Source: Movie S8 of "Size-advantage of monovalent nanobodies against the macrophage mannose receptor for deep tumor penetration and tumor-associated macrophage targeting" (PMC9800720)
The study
The authors inject fluorescent nanobodies (small single-domain antibody fragments) that bind the macrophage mannose receptor (MMR, CD206) into living, anaesthetised C57Bl/6 mice. They use intravital microscopy to compare one-domain (monovalent) and two-domain (bivalent) formats in liver, healthy hind leg muscle and tumor.

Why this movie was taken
It is the tumor recording with the bivalent format given alone. The tumor grew in the hind leg for about 3 weeks after intramuscular injection of MN/MCA1 fibrosarcoma cells. Green: FITC-dextran (2000 kDa), injected to show blood vessels. Red: Cy5-labelled bivalent anti-MMR nanobody, injected intravenously about 20 s after acquisition started; overlap with green looks yellow to orange. Single panel, two-photon microscopy, z-stacks projected to one image, about 17.8 s apart. The printed clock (min:s) runs from 00:00 to 11:34. Scale bar 100 µm. Colours are inferred from the labels used; no colour key is printed.

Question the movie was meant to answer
Where is the nanobody signal over time after injection, inside and outside the vessels, and how does its intensity change?

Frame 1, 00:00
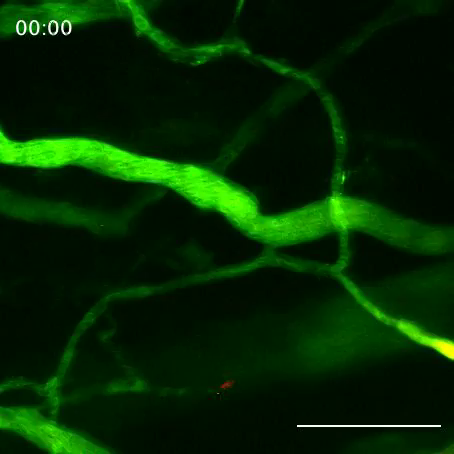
The tumor's blood supply is at baseline here, before any nanobody has been given. FITC-dextran fills a wide, winding vessel roughly 20-25 µm across and thinner, capillary-sized branches that join it or pass over it. At 2000 kDa the dextran is too large to cross most vessel walls readily, so it marks plasma. The tissue between vessels stays mostly dark, so there is no gross leak in this field; the broad haze beneath the thin branches is probably an out-of-focus vessel, though some leaked dextran is possible. Fine streaks along the lumens fit blood cells, which exclude dextran, moving during the scan, and suggest that these vessels are perfused.

The unlabelled spaces should hold fibrosarcoma cells, matrix and macrophages. In many tumors, some macrophages carry MMR, an endocytic receptor that cycles between surface and endosomes. A bivalent nanobody, about 30 kDa, is far smaller than the dextran, so it could leave the plasma and bind these cells; its two domains can slow its release. Plasma loss, through tissue entry and kidney filtration, will compete with this capture.

The Cy5 channel already shows one small spot lying over the haze and weak signal in the bright vessels. In the main vessel it scales with dextran, which fits spillover. The vessel at the field's edge carries more than twice as much at equal dextran brightness, so autofluorescence may add to it. All of this precedes injection and cannot count as MMR binding.

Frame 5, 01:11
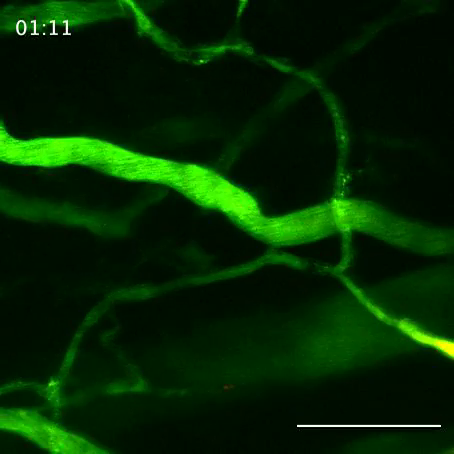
The tumor vessels stay perfused, but the nanobody has not visibly reached this field, although the stated injection time passed about 50 s ago. Dextran still fills the wide vessel and its branches at similar strength, and changing streaks in the lumen fit blood cells still moving through. In mice, blood usually recirculates within seconds to tens of seconds, so flow alone hardly explains the delay. The paper's two other tumor recordings and its muscle recording of the same format also show no nanobody in their vessels at this clock time, so the lag probably belongs to the shared injection procedure or an approximate start time rather than to this tumor's circulation.

Cy5-channel signal in the edge vessel was there before injection and has not spread along its lumen. The small spot over the broad haze has faded, probably by bleaching or leaving focus, which argues against nanobody accumulating there. One capillary stretch near a junction now looks patchy; blood cells displacing plasma could do this, as could a slight focal shift. The dark interstitium still gives no sign of gross dextran leak.

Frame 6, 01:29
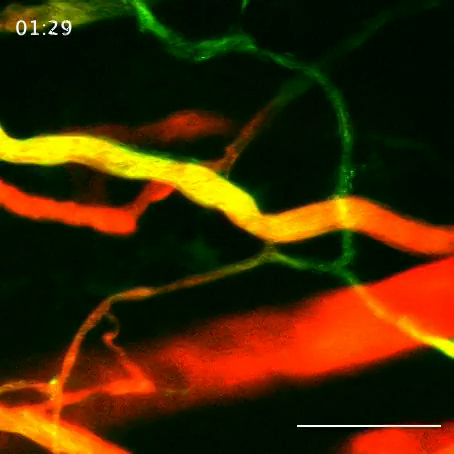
The nanobody has now arrived as a plasma bolus: between two scans, at most about 18 s apart, Cy5 filled most of the larger tumor vessels. Such speed, and its confinement to sharply bounded lumens, fits delivery by flow rather than MMR capture. The tissue between vessels remains dark, so neither extravasation nor macrophage binding is detectable yet. The broad haze beneath the thin branches is now confirmed as a deep vessel, roughly 60 µm wide, making gross dextran leak unlikely there.

Delivery looks uneven. The thin upper loop and the capillary junction below the main vessel still carry mainly dextran, while the branch leading away from that junction holds nanobody that weakens toward it. Slow or intermittent capillary flow, common in tumors, could explain this. However, z-slices are scanned in sequence, so superficial capillaries may simply have been imaged before the bolus arrived. Where thin branches cross the deep vessel, overlap prevents assigning the Cy5 to them.

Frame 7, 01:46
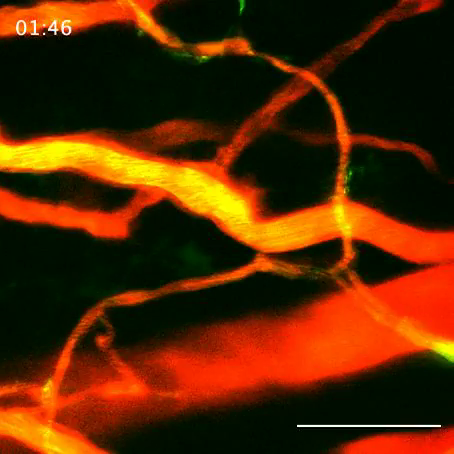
The nanobody bolus has now reached almost the whole perfused network. Cy5 fills the upper loop, the far part of the oblique branch, whose near end already carried some at the last scan, and a faint deeper capillary crossing behind the loop. These vessels are therefore open, and the earlier unevenness was mostly a short arrival delay, from slower capillary flow or scan order. A small vessel stub at the upper edge still shows only dextran. The short link between the two capillary junctions looks dim and streaky, but the tissue moved about 4 to 5 µm during this scan and several capillaries appear doubled, so its plasma content cannot be judged here.

Cy5 now also extends past the outer bend of the main vessel as a diffuse patch. This could be early extravasation, but faint dextran haze lay there before, so an out-of-focus branch or fold is equally plausible, and movement may widen it. Most interstitium remains dark, with no clear macrophage labelling. Dextran-positive puncta beside the loop lack obvious Cy5; they may be perivascular phagocytes holding dextran, or autofluorescence.

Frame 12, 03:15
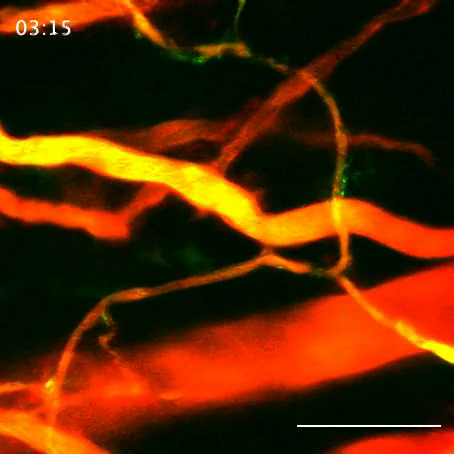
The tumor is in an early circulating phase, and the first nanobody is already collecting outside its vessels. Most Cy5 stays in plasma with sharp lumen borders, but weak, separate spots without matching dextran appear inside the main vessel's outer bend by about 02:22 and along the oblique branch by 03:15. Entry within one to two minutes of the bolus suits a small protein, and discrete spots suggest that something holds it; the cell type is a guess.

Plasma nanobody has probably begun to fall. In the lower thin capillary, where Cy5 is mostly below display saturation, Cy5 relative to dextran drops by roughly a fifth from 01:46, which mixing, kidney filtration and tissue entry could all cause. The main vessel cannot test this because its Cy5 is saturated. The upper loop dims in both channels, so focus drift or lower plasma content acts there.

The diffuse rim beyond the outer bend has narrowed, favouring an out-of-focus branch or fold for much of it, while a grainy spot beside it stays. A very faint Cy5 spot above one junction, present since about 02:04, also persists. Plasma now fills more of the short capillary link, apart from a dim gap. The dextran-positive puncta beside the loop remain without clear Cy5.

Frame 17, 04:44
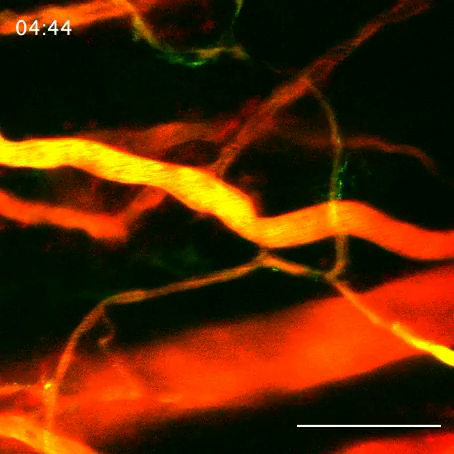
The tumor takes up nanobody at more sites outside its vessels, while most of it still circulates. Small Cy5 patches without matching dextran now sit beside the oblique branch, along the upper side of the main vessel, below its lower neighbour and near the upper loop. Those beside the oblique branch and the main vessel's bend build on spots already present at 03:15. The faint spot above the capillary junction stays weak. Fixed, separate patches fit nanobody crossing the wall and being held by perivascular cells, possibly MMR-positive macrophages; free diffusion alone should give a smoother haze. Binding and internalisation cannot be told apart here.

The upper loop and its feeding branch fade gradually in both channels. The sharper drop in the last scan partly reflects tissue movement, which doubles some capillaries. Selective nanobody clearance would spare dextran, so a focal shift or reduced plasma filling is likelier, and such a shift could also expose some newer spots.

In the vessel below the main one, round dark gaps of blood-cell size appear briefly, one at 03:51 and another farther along at 04:09. They are probably single cells moving slowly enough to exclude plasma in the projected scan. Dextran-positive puncta still lack clear Cy5, and large vessels remain strongly filled.

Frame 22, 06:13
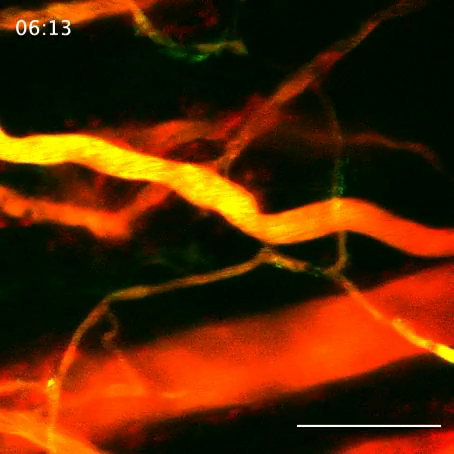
The tumor is accumulating more nanobody outside its vessels while plasma still carries most of it. Cy5 patches that lack matching dextran now dot the tissue near the main vessel's bend, below its lower neighbour and along the deep vessel's lower border, and the pair above the main vessel holds its position. Nanobody has probably crossed the walls and been retained by perivascular cells, plausibly MMR-positive macrophages, since fixed, separate patches fit binding better than free diffusion. Without a non-binding control, receptor specificity remains a guess.

The upper loop keeps fading in both channels, while the vessel below the main one begins to brighten in dextran. Opposite changes in different vessels fit focus moving through the tissue better than a general loss of plasma. Such a shift could expose some deeper patches, but gradual appearance at several sites favours real uptake.

In that lower vessel, a dark gap about 6-7 µm wide appeared at 05:20, near the place of the gap at 03:51, and stayed nearly in place while plasma filled the lumen around it. Freely flowing blood cells would not stay, so this is probably a leukocyte arrested or crawling at the wall, or a tiny platelet clump.

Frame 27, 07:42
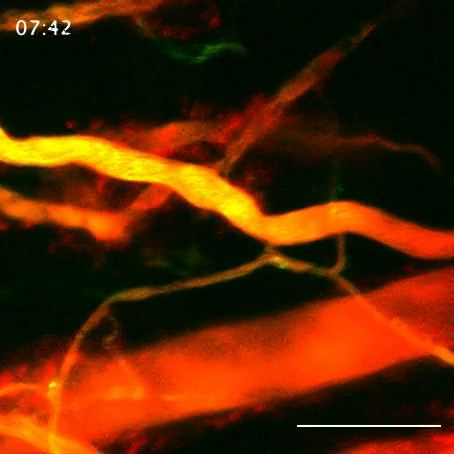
The tumor keeps accumulating nanobody outside its vessels, while plasma still carries the strongest signal. Cy5 patches without matching dextran have strengthened in place around the oblique branch, beside the upper vessel and along the deep vessel's lower border. They remain close to vessels and mostly granular, which fits capture by perivascular cells, probably MMR-positive macrophages, better than a spreading fluid leak. Dextran shows no comparable rise there, so the walls probably pass the small nanobody selectively.

The right-hand loop nearly vanishes and the edge capillary dims stepwise in both channels, while the vessel below the main one grows clearly brighter in dextran. Focus slowly moving deeper explains this better than reduced plasma filling, and may sharpen deeper patches too.

The upper stub and its feeder lose Cy5 mainly in the last two scans, leaving a dextran streak. That could be local flow loss with dextran left behind, or a separate dextran-holding structure once the lumen leaves focus.

The short capillary link has refilled, so its gap was transient. In the lower vessel the dark gap blurs after 06:31; by 07:25 two narrow gaps cross the lumen, one about 10 µm along from the old site and one farther on. More than one slow or arrested blood cell is therefore likely, unless drift changed which part of the lumen is seen.

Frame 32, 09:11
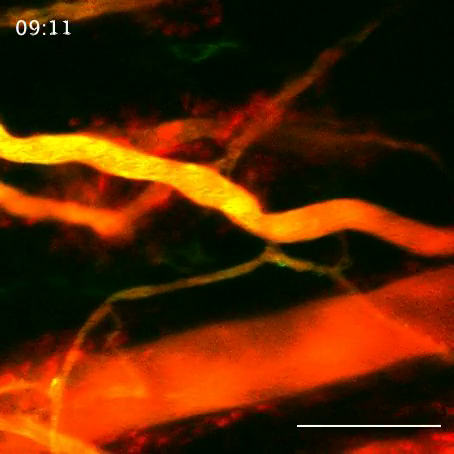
The tumor keeps retaining nanobody outside its vessels. Cy5 patches without matching dextran become more distinct along the oblique branch, above the main vessel and along the deep vessel's lower border, and new weak ones emerge beside the deeper capillary beyond the oblique branch. They gain strength in place, many as clusters of grains, which fits perivascular cells holding nanobody at their surface or in endosomes, probably through MMR, though neither the receptor nor internalisation is shown. A thin Cy5 streak between the main and lower vessels also persists; it could be a cell process or a small capillary.

Plasma still carries the strongest Cy5, so uptake and circulation overlap. The short hooked capillary and the one crossing the deep vessel fade gradually in both channels, which again suggests focus drifting deeper or less plasma filling, not nanobody clearance alone. Drift may also sharpen some deeper patches.

In the lower vessel, a narrow dark gap was clear again at 08:36, about 10 µm from where the first one sat, and now only a shallow dim stretch remains. A slow or arrested blood cell may have moved on or left focus.

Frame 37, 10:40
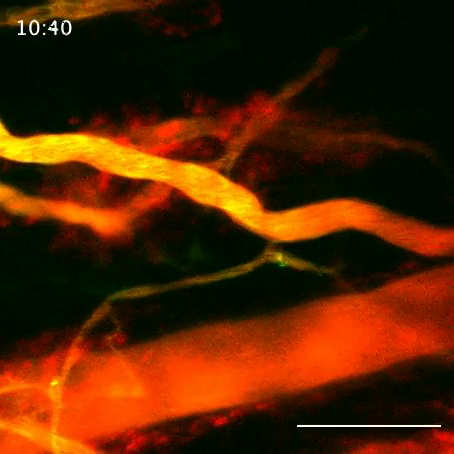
The tumor holds its nanobody in the same perivascular sites, and plasma remains strongly labelled, so capture has not emptied the circulation. The clusters beside the oblique branch and above the main vessel stay in place with little gain, while those along the deep vessel's lower border and beside the deeper capillary are becoming more distinct. Stable older sites fit retention by cells, probably MMR-positive macrophages, better than freely moving fluid. The younger, deeper ones may still be filling, or may be coming into focus. A faint Cy5 spot between the main and deep vessels, which built up slowly over earlier scans, may be another such site.

Capillary filling changes more. The short link loses plasma signal along its middle by 09:47 and has largely refilled by 10:23, which fits a passing train of blood cells or a brief plug. The dextran-positive punctum at its junction persists throughout, so it is probably held at or beside the wall rather than flowing.

The hooked capillary and the one crossing the deep vessel fade almost completely and do not recover, consistent with continued focus drift or lost perfusion. The upper dextran streak also disappears, which weakens the idea of a fixed dextran deposit remaining in focus.

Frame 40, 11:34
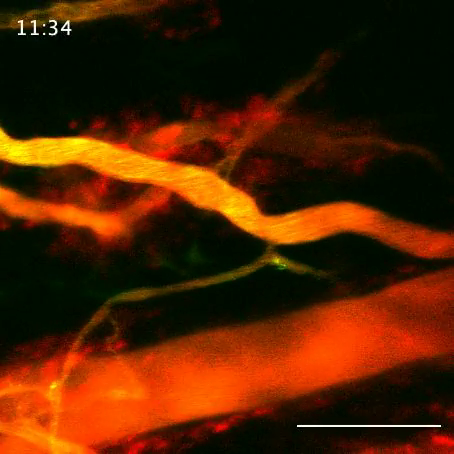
The tumor ends the recording with nanobody in two pools: much of it still in plasma, and a smaller share held in perivascular tissue. About 10 minutes after the bolus arrived, Cy5 still fills the large vessels, and shifting oblique streaks in the main lumen fit blood cells still flowing. The plasma pool has nevertheless shrunk: in the lower thin capillary, Cy5 relative to dextran is now about half of its value at 01:46. Kidney filtration, expected for a protein of about 30 kDa, and uptake in other organs and in tissue could all contribute. The main vessel now looks richer in Cy5 only because its dextran signal has faded gradually while its Cy5 stays at display saturation.

The Cy5 clusters along the oblique branch and above the main vessel keep their places without clear growth. Those beneath the deep vessel and beside the deeper capillary still strengthen in this last minute. Their fixed places again favour retention by cells, probably MMR-positive macrophages, over loose fluid, though focus drift may exaggerate the gain. Tissue uptake has therefore not clearly reached a plateau. The dextran-positive punctum at the capillary junction also stays put, without matching Cy5 capture.

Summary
The tumor's blood delivers the nanobody quickly, and the tissue then takes up a small share slowly. At 00:00 dextran marks plasma in wide vessels and thin capillaries, and the tissue between them is almost free of Cy5. The nanobody arrives as a bolus between 01:11 and 01:29 and fills nearly the whole perfused network by 01:46. At first it stays mainly in plasma.

Weak Cy5 spots without matching dextran appear outside the vessels from about 02:22 to 03:15. They strengthen through 09:11 along the oblique branch, above the main vessel and beneath the deep vessel. The first two groups then hold steady, while those beneath the deep vessel and beside a deeper capillary still gain at 11:34. The small nanobody probably crosses walls that largely retain the 2000 kDa dextran. Perivascular cells, plausibly macrophages carrying MMR, then hold it at their surface or in endosomes.

Plasma still carries strong Cy5 at the end, though clearly less than at the start. Superficial capillaries fade in both channels while the vessel below the main one brightens in dextran, so focus probably drifts deeper and limits what can be compared.

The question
The movie answers this partly. It shows location well: Cy5 is almost absent from the field before 01:11, lies almost wholly within vessels at 01:46, and from about 02:22 to 03:15 also forms separate extravascular spots, clearest at 09:11 and 11:34. Extravascular signal rises over minutes; some sites level off after 09:11, deeper ones do not.

Vascular signal rises within one scan or two, then falls slowly. In a thin capillary whose Cy5 is mostly unsaturated, Cy5 relative to dextran drops steadily to about half by 11:34. The main vessel hides this because its Cy5 stays at display saturation; its changing hue follows dextran. Focus drift and z-projection still prevent reliable rates.

Without a macrophage marker or non-binding nanobody, MMR binding is not shown. In the paper's tumor recording of the monovalent form after excess unlabelled bivalent nanobody, tissue Cy5 also rises, but as a more diffuse haze with few bright patches. So a rise alone does not prove binding, while bright, separate patches are more suggestive. That is one recording, with another format and another field.

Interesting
1. Nanobody patches cluster beside some vessels, while tissue around the lower thin capillary stays nearly dark at 11:34. Macrophages may occupy particular perivascular niches, or wall permeability may differ. In other tumors, cancer cells lacked MMR, and macrophages rich in it were reported in hypoxic regions or, after chemotherapy, along vessels (PMC8132149), so early patches may also simply mark where nanobody arrives first. The unevenness is fairly certain, its cause is not, and focus drift may contribute. A macrophage reporter, MMR-deficient mice and a non-binding nanobody would separate these.

2. Dextran-positive puncta, including one at a capillary junction from about 02:58 to 11:34, show little Cy5 of their own. They may be phagocytes with little accessible MMR, or autofluorescence. MMR can itself take up dextran, so interference with nanobody binding is another guess. Confidence is low. Imaging without dextran and staining the same sites would test this.

3. Dark, cell-sized gaps come and go in the vessel below the main one: briefly at 03:51 and 04:09, nearly in place from 05:20 to 06:31, then two at once around 07:25 to 07:42 and one at 08:36. They may be slow or arrested leukocytes, or platelet clumps, with low to moderate confidence. Labelled leukocytes and platelets, with fast single-plane imaging, would decide.

